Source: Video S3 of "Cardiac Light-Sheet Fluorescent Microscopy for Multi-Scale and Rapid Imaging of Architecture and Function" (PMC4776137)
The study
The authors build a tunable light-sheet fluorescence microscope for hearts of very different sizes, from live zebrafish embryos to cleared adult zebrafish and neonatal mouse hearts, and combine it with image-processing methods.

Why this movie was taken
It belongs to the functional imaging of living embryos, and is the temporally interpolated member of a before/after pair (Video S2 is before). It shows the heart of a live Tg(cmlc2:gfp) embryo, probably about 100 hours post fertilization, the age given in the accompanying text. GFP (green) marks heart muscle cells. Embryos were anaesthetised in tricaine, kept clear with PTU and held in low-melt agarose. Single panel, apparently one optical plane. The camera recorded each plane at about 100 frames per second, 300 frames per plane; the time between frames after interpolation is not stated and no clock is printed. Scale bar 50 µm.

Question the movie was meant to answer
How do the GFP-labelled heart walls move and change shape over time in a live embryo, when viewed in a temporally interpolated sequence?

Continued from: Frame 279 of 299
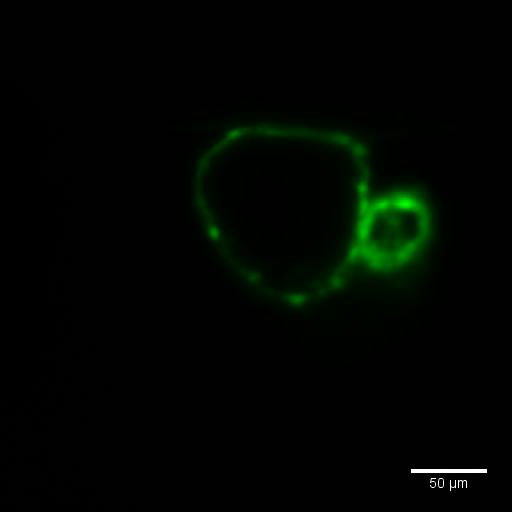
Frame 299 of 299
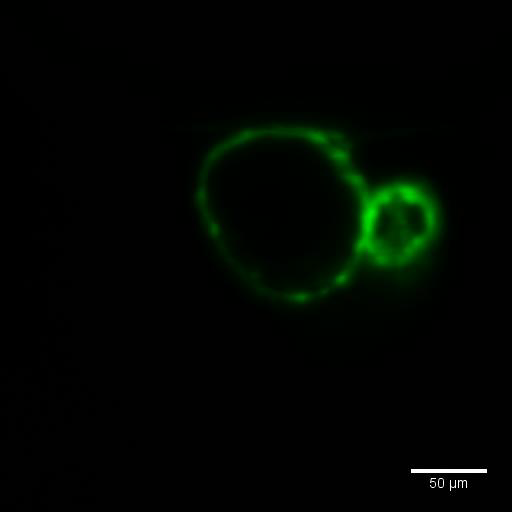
The atrium is probably starting its next contraction while the ventricle is in early relaxation, so the movie ends as a new diastole begins. The atrial shoulder beside the ventricle folds inward by about 14 µm, mostly after frame 292, and the upper far corner rounds in slightly, while the floor hardly moves. The ventricle cannot be pushing this wall in, because the junction still moves about 4 µm away from the atrium. The folded wall also looks thicker and knobbier, as shortening muscle would, although tension from the retreating junction could straighten it and a faint leftover outer contour shows blending.

The ventricular lumen deepens from about 27 to 33 µm as the roof lifts more than the floor. Far wall and junction move together, so much of the remaining motion is displacement. Faint signal persists in the cavity.

The same order appeared around frames 137 to 146: the atrial shoulder leads, before the ventricle expands toward the atrium. The recording thus covers nearly two similar beats.

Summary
The zebrafish embryonic heart moves blood by alternating contraction of two muscular chambers, and this plane shows their labelled walls through nearly two beats. Flow, valves and calcium are not visible.

Frames 1–24: the atrium shrinks and its wall brightens, probably by active contraction, while the ventricle widens. The atrial section is smallest near frame 24 and begins to reopen while the ventricle is still at its fullest, near frames 31–36. The ventricular lumen then narrows and its muscle thickens inward, pulling the shared junction away and stretching the relaxed atrium, from about 76 µm wide at frame 31 to 108 µm by frame 123. Strands cross the ventricular lumen from about frame 85, and the ventricle stays near its smallest from about frame 104 to 140. From about frame 137 the atrial shoulder folds inward, then the ventricle expands, and frame 151 resembles frame 1.

The second beat follows the same course: smallest atrium near frame 175, fullest ventricle near 181–186, clear contraction by frame 199, end-systole around frames 241–279, and atrial infolding again by frame 299. Matching phases lie about 151–153 frames apart.

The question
The movie answers this well for wall shape, only partly for timing. It clearly shows reciprocal shape change: the thin atrial wall stretches as the thick ventricular wall closes in, then folds or moves inward as the ventricle reopens. Frames 1 and 46 show the contrast between the chambers' states, and frames 151 and 199 show that it repeats. The junction moves most, while the ventricle's far wall moves little.

Interpolation stretches about 50 camera frames of the companion recording (Video S2) to 299, so each real step is blended over about six frames. This produces doubled roof contours near frames 11 and 163, but the layered ventricular floor and the lumen strands are present before interpolation. In Video S2 a beat lasts about 25 frames. If those were recorded at the stated 100 frames per second or so, the heart beats about four times per second, a rate reported for zebrafish larvae (PMC8771564). Conduction delay cannot be measured. One plane also cannot separate contraction fully from rotation or tissue crossing it, and chamber volumes remain unknown.

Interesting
1. The ventricle stays near its smallest until the atrium contracts, then nearly all its expansion in this plane coincides with atrial emptying (frames 137–151 and 1–24; 151–175). This fits zebrafish larvae, where filling depends largely on atrial contraction (PMC8771564). Confidence is moderate to good. Blood-cell tracking through the canal, with atrial contraction selectively weakened, would test it.

2. Atrial refilling seems to have two steps. The upper far wall springs outward before the ventricle shortens (frames 24–31, 175–185); later the atrium widens mainly because the ventricle pulls their junction away while the far wall stays nearly still (frames 57–85, 210–241). Confidence in the sequence is good, in the causes moderate; inflow pressure could contribute. Imaging inflow while weakening ventricular contraction would separate them.

3. Strands divide the ventricular lumen near end-systole in both beats, and in all twelve beats of Video S2. They are probably trabeculae drawn together, since these are clearly present in zebrafish by 72 hours (PMC5477525), but a wall rising into the plane each beat would recur too. Confidence is low to moderate. Phase-matched 3D stacks with an endocardial marker, and embryos lacking Nrg2a, which is needed for trabeculation (PMC5477525), would separate these.

